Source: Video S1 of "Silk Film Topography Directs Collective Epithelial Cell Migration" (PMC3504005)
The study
The authors grow sheets of human corneal-limbal epithelial (HCLE) cells, an immortalized line, on transparent films cast from silk fibroin. The films are either flat or moulded with parallel micrometre-scale ridges, and glass is the control. Sheets are started from a small droplet of dense cell suspension. The authors ask how surface shape affects movement of the sheet and of the single cells in it.

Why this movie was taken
It is the example of a sheet on a flat, unpatterned silk film, for comparison with the patterned films. The view is of the sheet's border region and the bare film next to it. Filming began about 1 day after seeding. The caption mentions no drug or antibody treatment. Phase contrast, a single panel, no fluorescent markers. One frame every 10 min for 10 h (61 frames); the elapsed time is printed at top left. Scale bar 200 µm.

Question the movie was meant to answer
How do the sheet border and the individual cells behave over 10 h on a silk surface without ridges?

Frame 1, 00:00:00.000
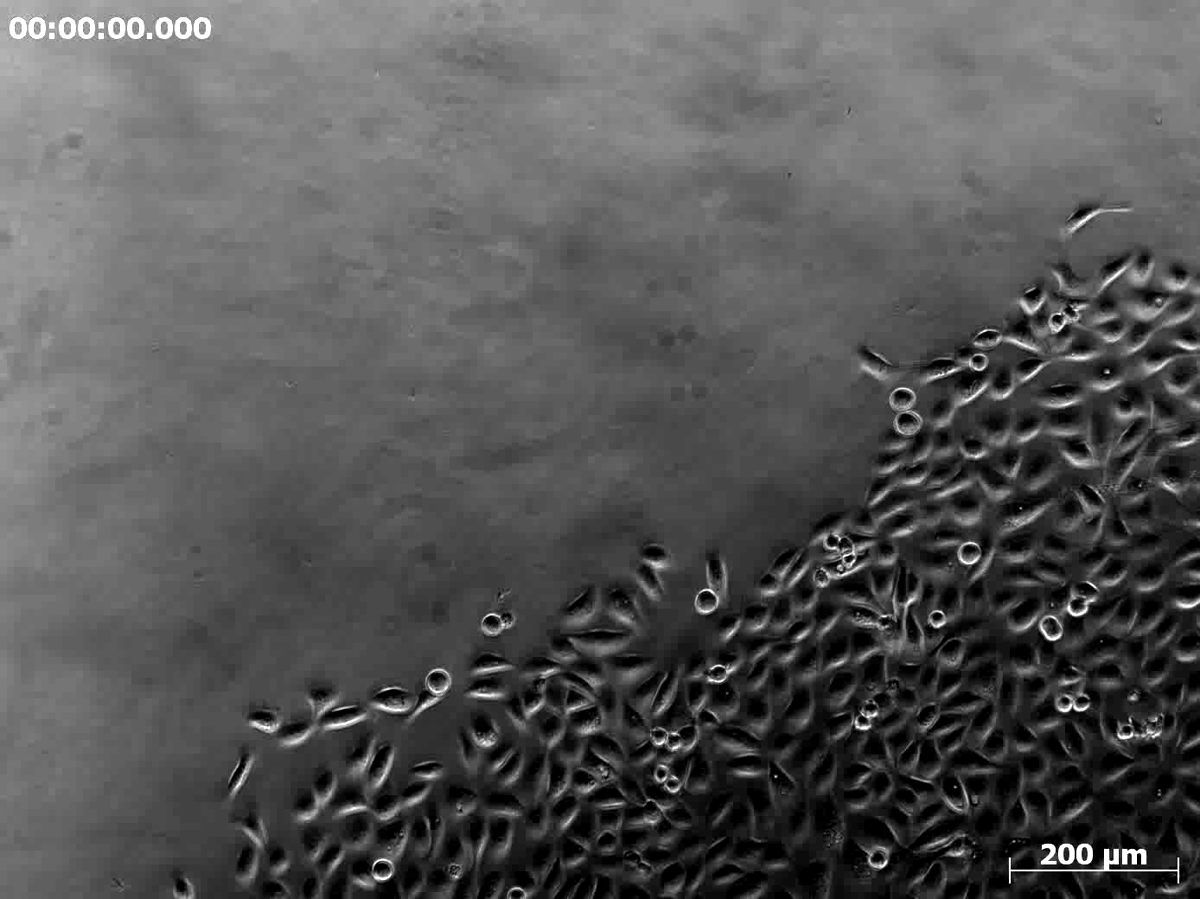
These human corneal-limbal epithelial cells form a crowded sheet bordering bare, flat silk, so cells at the margin have free space on one side and neighbours on the other. In other epithelia, border cells push actin-driven lamellipodia onto open substrate and grip it through integrins, while cadherin junctions pass tension to the cells behind; division adds cells and crowding. Silkworm fibroin lacks the RGD integrin-binding motif, so these cells probably hold on through proteins adsorbed from medium or secreted by themselves. Without ridges to guide them, the film should impose no preferred axis, and the movie tests how the border and individual cells then move.

About a day after seeding, most cells have attached and spread. Inside the sheet they are closely packed, oval to polygonal, with long axes pointing many ways. The border is ragged and looser: cells are more elongated, some linked in a thin chain around a gap, and one cell beyond the margin carries a long, thin process, suggesting weak cohesion there. Scattered round, phase-bright cells are weakly attached; some are probably in mitosis and the touching pairs may be new daughters, but dying or unattached cells look similar. One frame cannot yet show whether the sheet is advancing.

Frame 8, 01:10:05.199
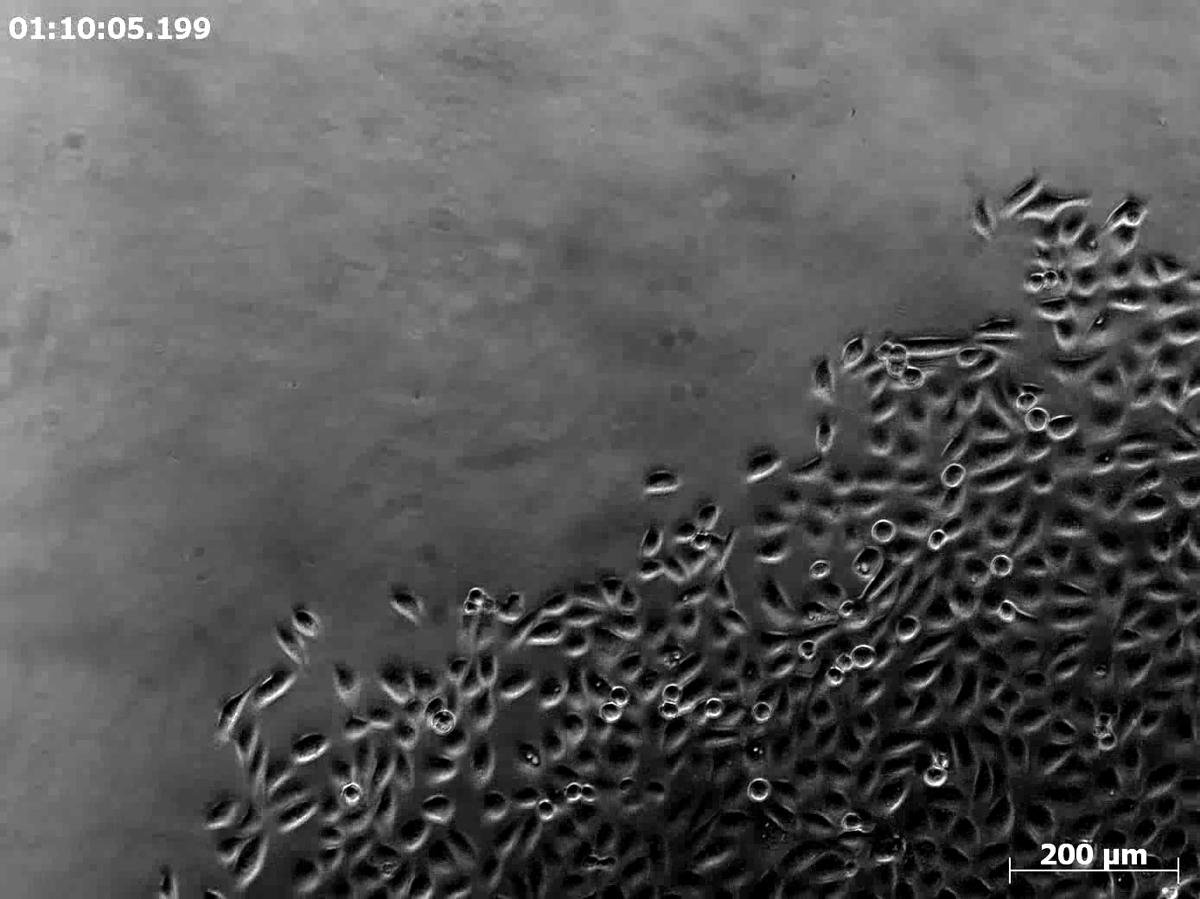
The sheet is now invading bare silk, and its packed interior moves with it. Over 70 minutes much of the border has advanced by several tens of micrometres, while its lower flank has barely moved. Cells more than about 100 µm behind the margin flow together at roughly 70 µm/h, outward and somewhat toward the lower flank, in a far more uniform direction than border cells. Border cells probably crawl on lamellipodia too thin to see here; followers may crawl as well, or be pulled or pushed by neighbours. Because the film has no ridges, the uneven advance more likely reflects local differences in crawling and cohesion. Small groups push out as lobes, a few cells stand free ahead of them, and gaps open just behind the margin, so some contacts there yield faster than followers close in. Elsewhere junctions seem to hold: slender cells stretch along the edge between lobes, as if under tension.

Cells also divide as the sheet moves. One round interior cell becomes a touching pair within 20 minutes, and two round border cells give way to a cluster of about four smaller ones, supporting mitosis for these. In so short a time, division adds few cells, so migration and loosening probably drive most of the expansion.

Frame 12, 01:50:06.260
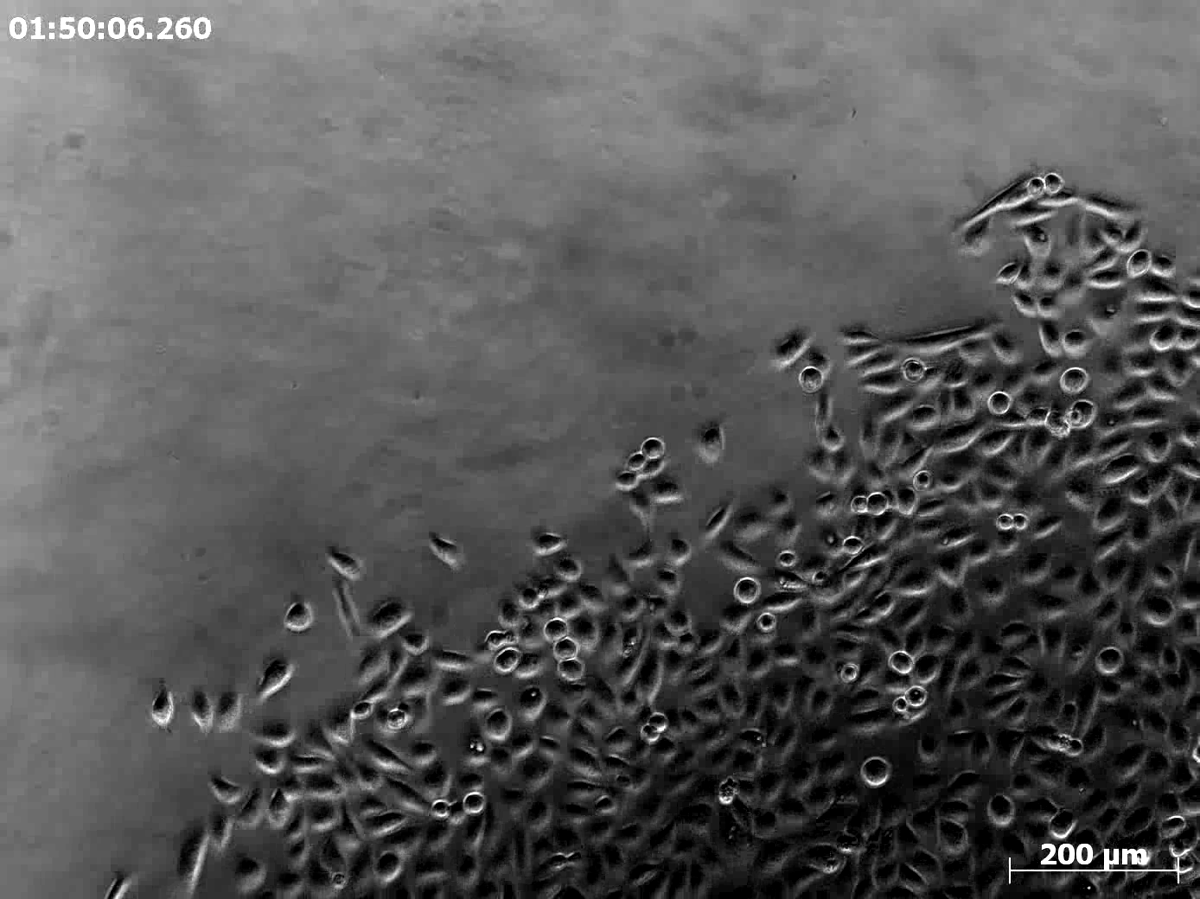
The sheet is still invading, and its lower flank, which had lagged, has now caught up: cells there have spread tens of micrometres onto bare silk, several of them separated. The flank's earlier delay was therefore temporary, which fits local variation in crawling and cohesion rather than a lasting barrier in the film. Free cells ahead of the margin keep heading outward, two of them travelling roughly 70–90 µm in 40 minutes, so they can migrate persistently without continuous neighbour contact. In contrast, the slender cells spanning the edge between the upper lobes have hardly moved, probably because junctional tension restrains them.

Leading cells also remain able to divide. A cell at the upper lobe's tip rounds up by 01:20 and is a touching pair by 01:50. Another, at the tip of a middle lobe, rounds by 01:40 and is probably in mitosis, but at 01:50 it is still a single round body with neighbours pressed against it. An interior cell also ends as a pair. Mitotic cells probably pause their crawling while rounded, as neighbours keep moving.

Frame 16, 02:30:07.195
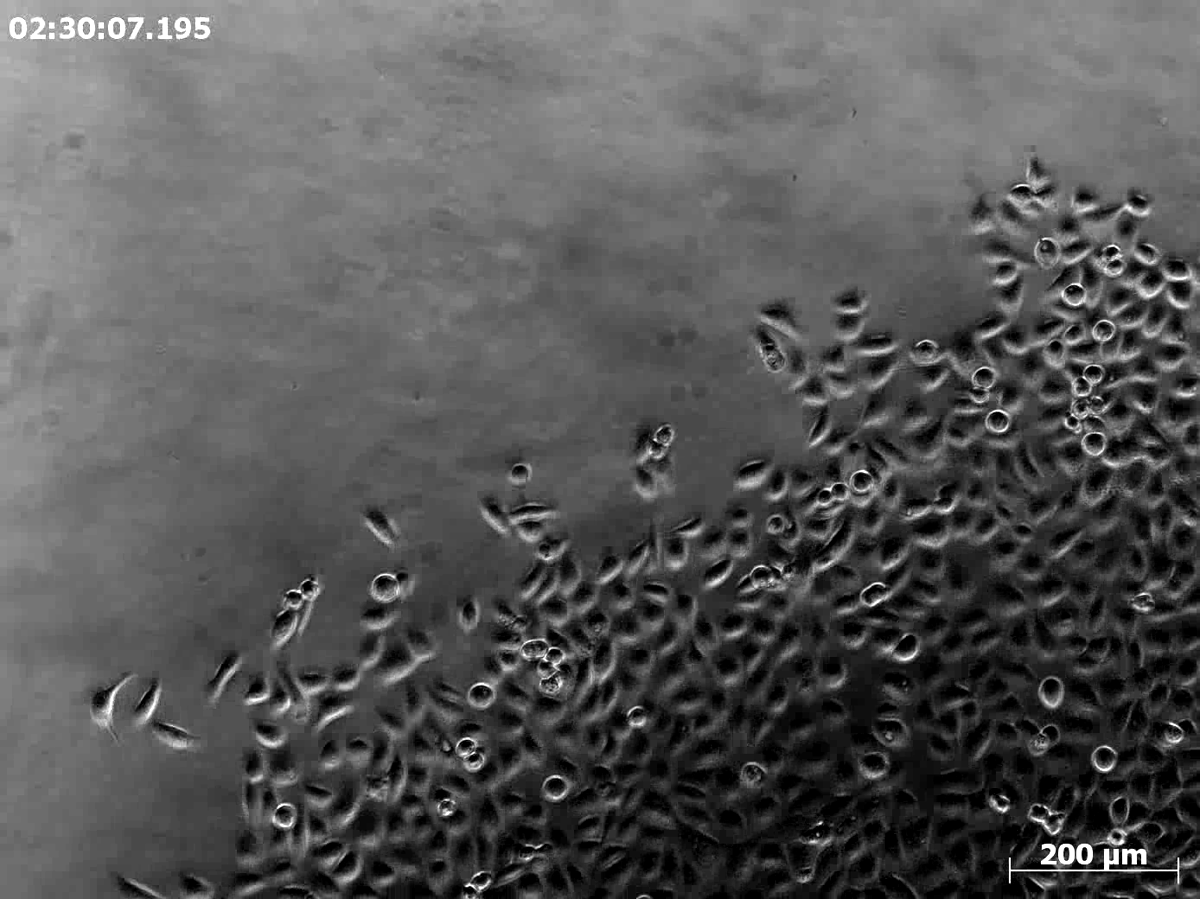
The upper border is loosening into shorter, more independent cells. The slender cells spanning the bay between the lobes tilt by 02:00, shorten, and are gone as a bridge by 02:20, while the floor of the bay barely advances. Their junctional hold was therefore temporary; probably an end contact yielded and the cells recoiled or contracted. The elongated cells along the upper lobe's rim shorten too.

Free cells do not all simply head outward. Three off the lower flank move about 60–70 µm farther onto bare silk, but one ahead of the middle border turns back and rejoins the sheet. With no ridges to align them, they probably keep their own polarity for a while, then reorient.

Division needs no place in the sheet: a cell ahead of the lower border rounds by 02:00 and, after neighbours touch it at 02:20, is a pair by 02:30, while a second round cell beside it stays single. The middle lobe's tip cell, round since 01:40, splits by 02:20, so rounding can last about 40 minutes. In the interior, another round cell is a pair by 02:10, and its daughters have flattened 10 minutes later, suggesting quick re-adhesion.

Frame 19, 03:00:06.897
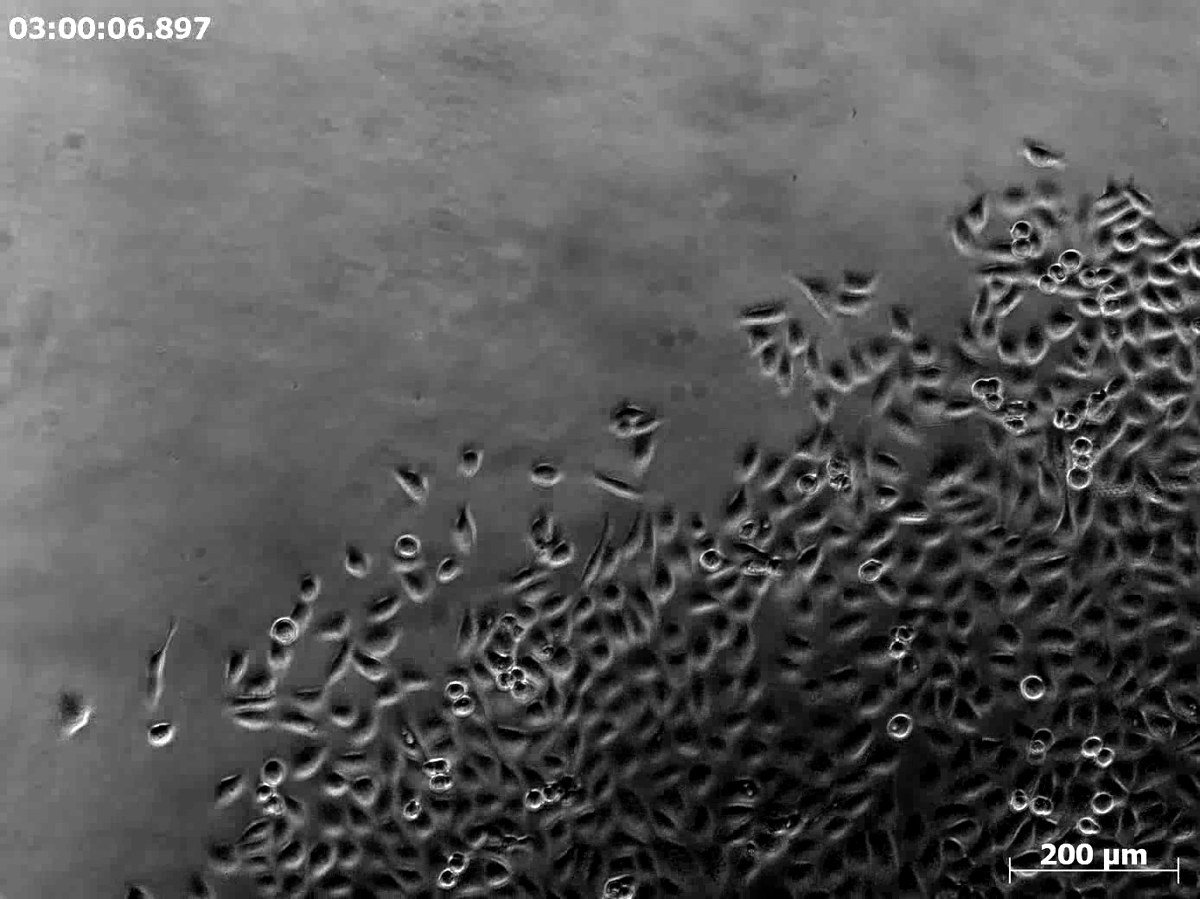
The expanding border is fragmenting as it advances: more cells travel singly along the middle margin, and a gap opens inside the upper lobe. The middle lobe fans out behind a narrow neck. The cells probably pull apart faster than followers can fill the space.

Free cells also choose different directions on this ridge-free film. In 30 minutes one off the lower flank crawls about 80 µm outward and stretches into a long process, while another returns about 90 µm to the sheet. A third, off the middle border, moves roughly along the margin. Two flank cells are joined by a thin strand at 02:50; by 03:00 it is gone and the follower is rounder, consistent with a stretched contact or retraction fibre letting go.

Division continues: one round cell below the bay is a pair by 02:40, and a deeper one stays round until 02:50 before appearing as a pair at 03:00. Another remains round throughout, so rounding can last at least 30 minutes, though mitosis there is unproven.

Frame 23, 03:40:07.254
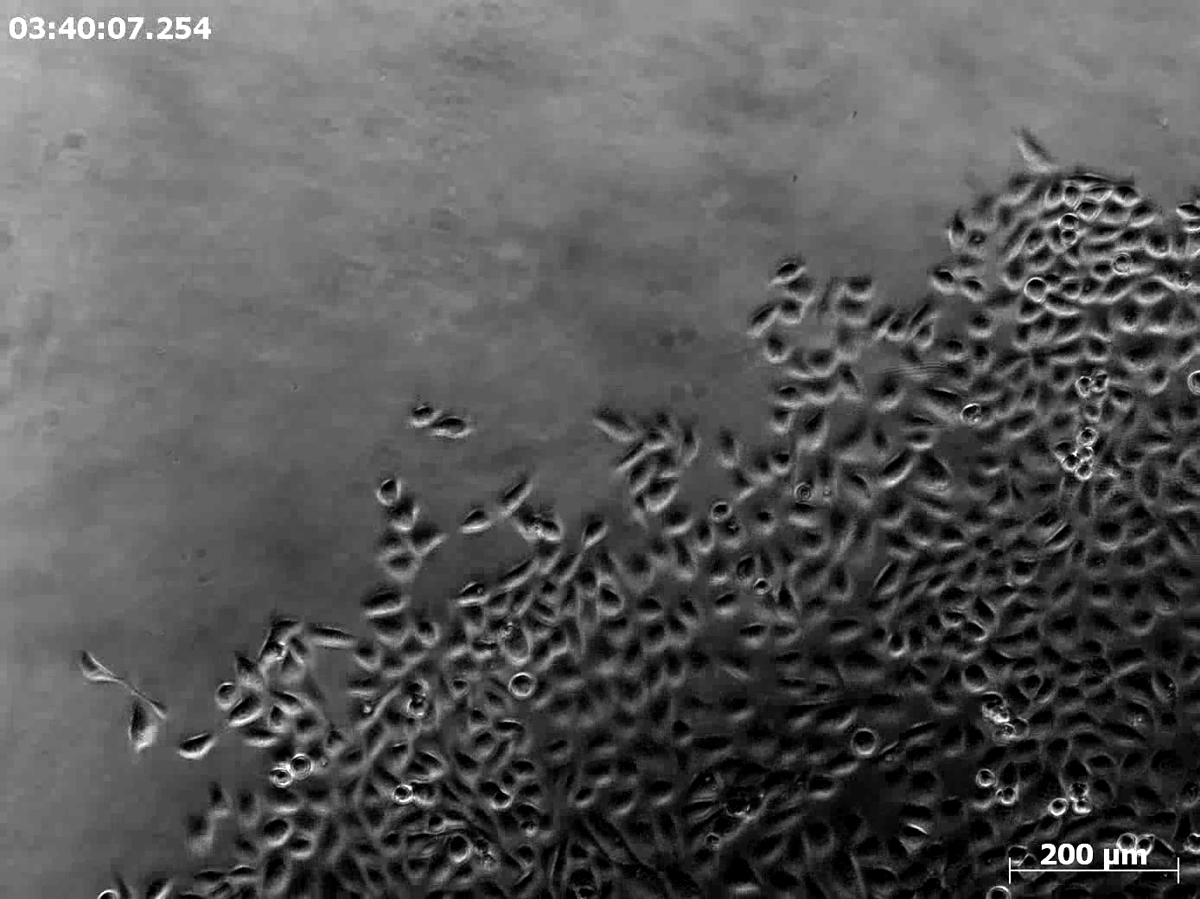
The sheet is now re-knitting its border rather than scattering further, so the fragmentation noted at 03:00 was largely temporary. Cells close the gap inside the upper lobe by about 03:20, and by 03:40 they form a compact dome with flattened cells along its rim, though its tip has barely advanced. The middle lobe's neck has broadened, and below it cells have gathered into a new projection connected to the sheet. Followers are catching up, and renewed cadherin contacts probably hold them together.

Free cells also find one another: two that were about 70 µm apart meet by 03:20 and then move outward as a pair. Off the lower flank, the outermost cell turns back roughly 80 µm, while the elongated cell swings its axis and stretches around a thin waist, perhaps pulled by opposing protrusions.

One round interior cell appears as two flattened daughters by 03:20. The bright round cluster below the upper lobe persists without flattening, so not all of its cells need be mitotic; some may be loosely attached or dying.

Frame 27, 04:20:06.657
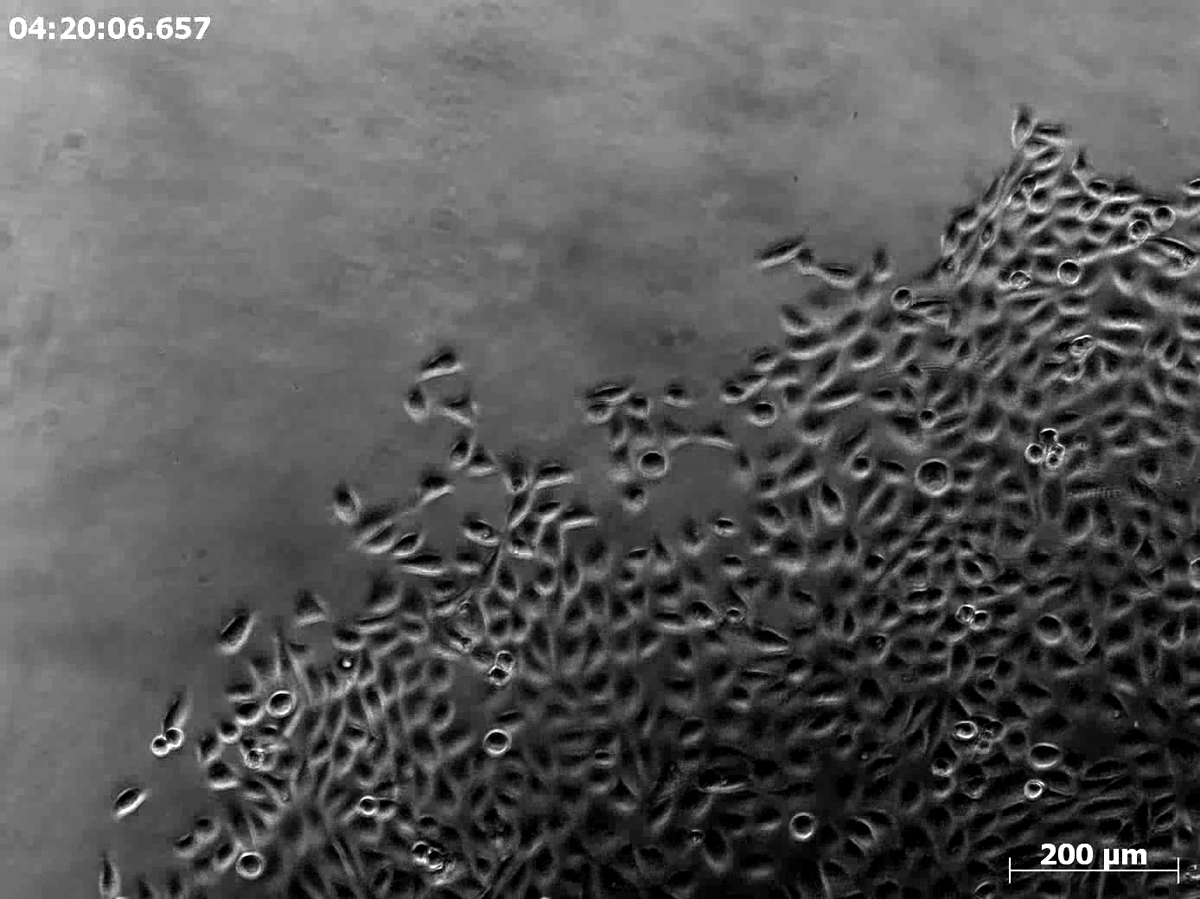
The sheet's upper lobe now seems to be pulled out by a few leading cells. Its dome sharpens into a point, with cells behind the apex advancing roughly 50 µm and slender cells aligning along one flank toward the tip, as if junctions transmit tension from the front. Followers also fill much of the loose border beside it.

Re-knitting is not uniform. From about 04:00 the middle lobe separates again at its base, and a bare gap opens with one thin cell arched over it, so the broadened neck noted earlier did not last. The free pair also comes apart: its cells stretch end to end by 04:00, then one carries on, about 75 µm outward in 40 minutes, while its partner hardly advances. By 04:20 they stand about 50 µm apart, and cells trailing out from the sheet have reached the one left behind.

Off the lower flank, the thin-waisted cell retracts by 04:00. Its neighbour rounds by 03:50 and is a pair by 04:20, so isolated cells still divide. An interior pair also appears by 04:20, while an unusually large cell rounds by 04:10, possibly entering mitosis. The bright cluster stays round but drifts, which further weakens mitosis as its explanation.

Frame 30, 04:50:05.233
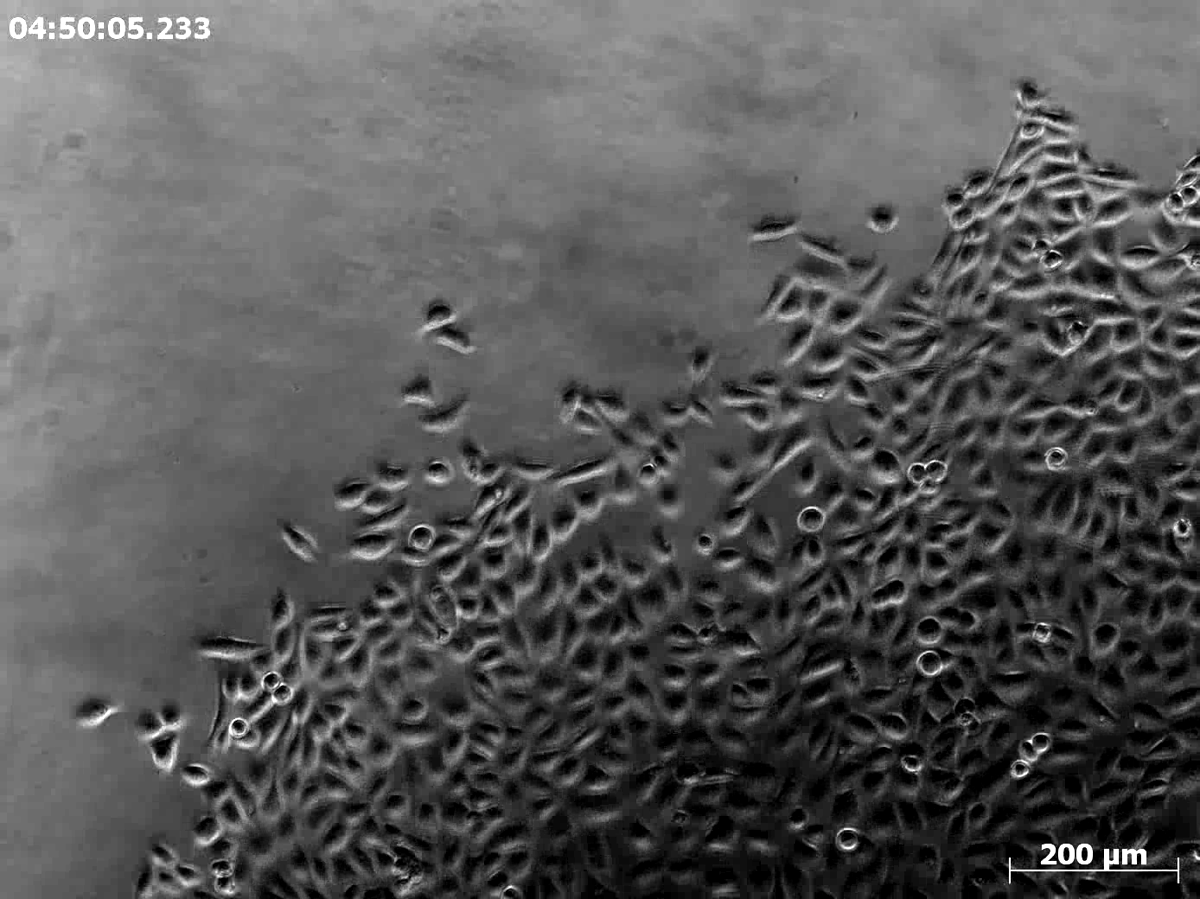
The upper lobe is still being pulled outward: its tip gains about 35 µm, and slender cells now align behind it as well as along its flank, suggesting that tension reaches followers several rows back. Off the middle margin, free cells exchange partners. By 04:30 a follower from the trailing chain comes up beside the leading cell, while the leader's former partner slips back about 25 µm to the cells behind. The new pair travels roughly 55 µm outward, so small contacts form anew as links to the sheet fail. The arched cell over the middle gap is gone by 04:40, but other cells reconnect around it and partly fill it. A free lower-flank cell crawls about 110 µm, obliquely outward.

The large round cell does divide: by 04:40 it is replaced by three touching cells. This suggests multipolar mitosis, perhaps in a polyploid cell of this immortalized line, though a neighbour could supply the third, which is the smallest. Ordinary pairs appear at the flank and in the interior, while the flank's earlier daughters re-spread. The persistent bright cluster disperses to one round cell; the others may have spread or detached.

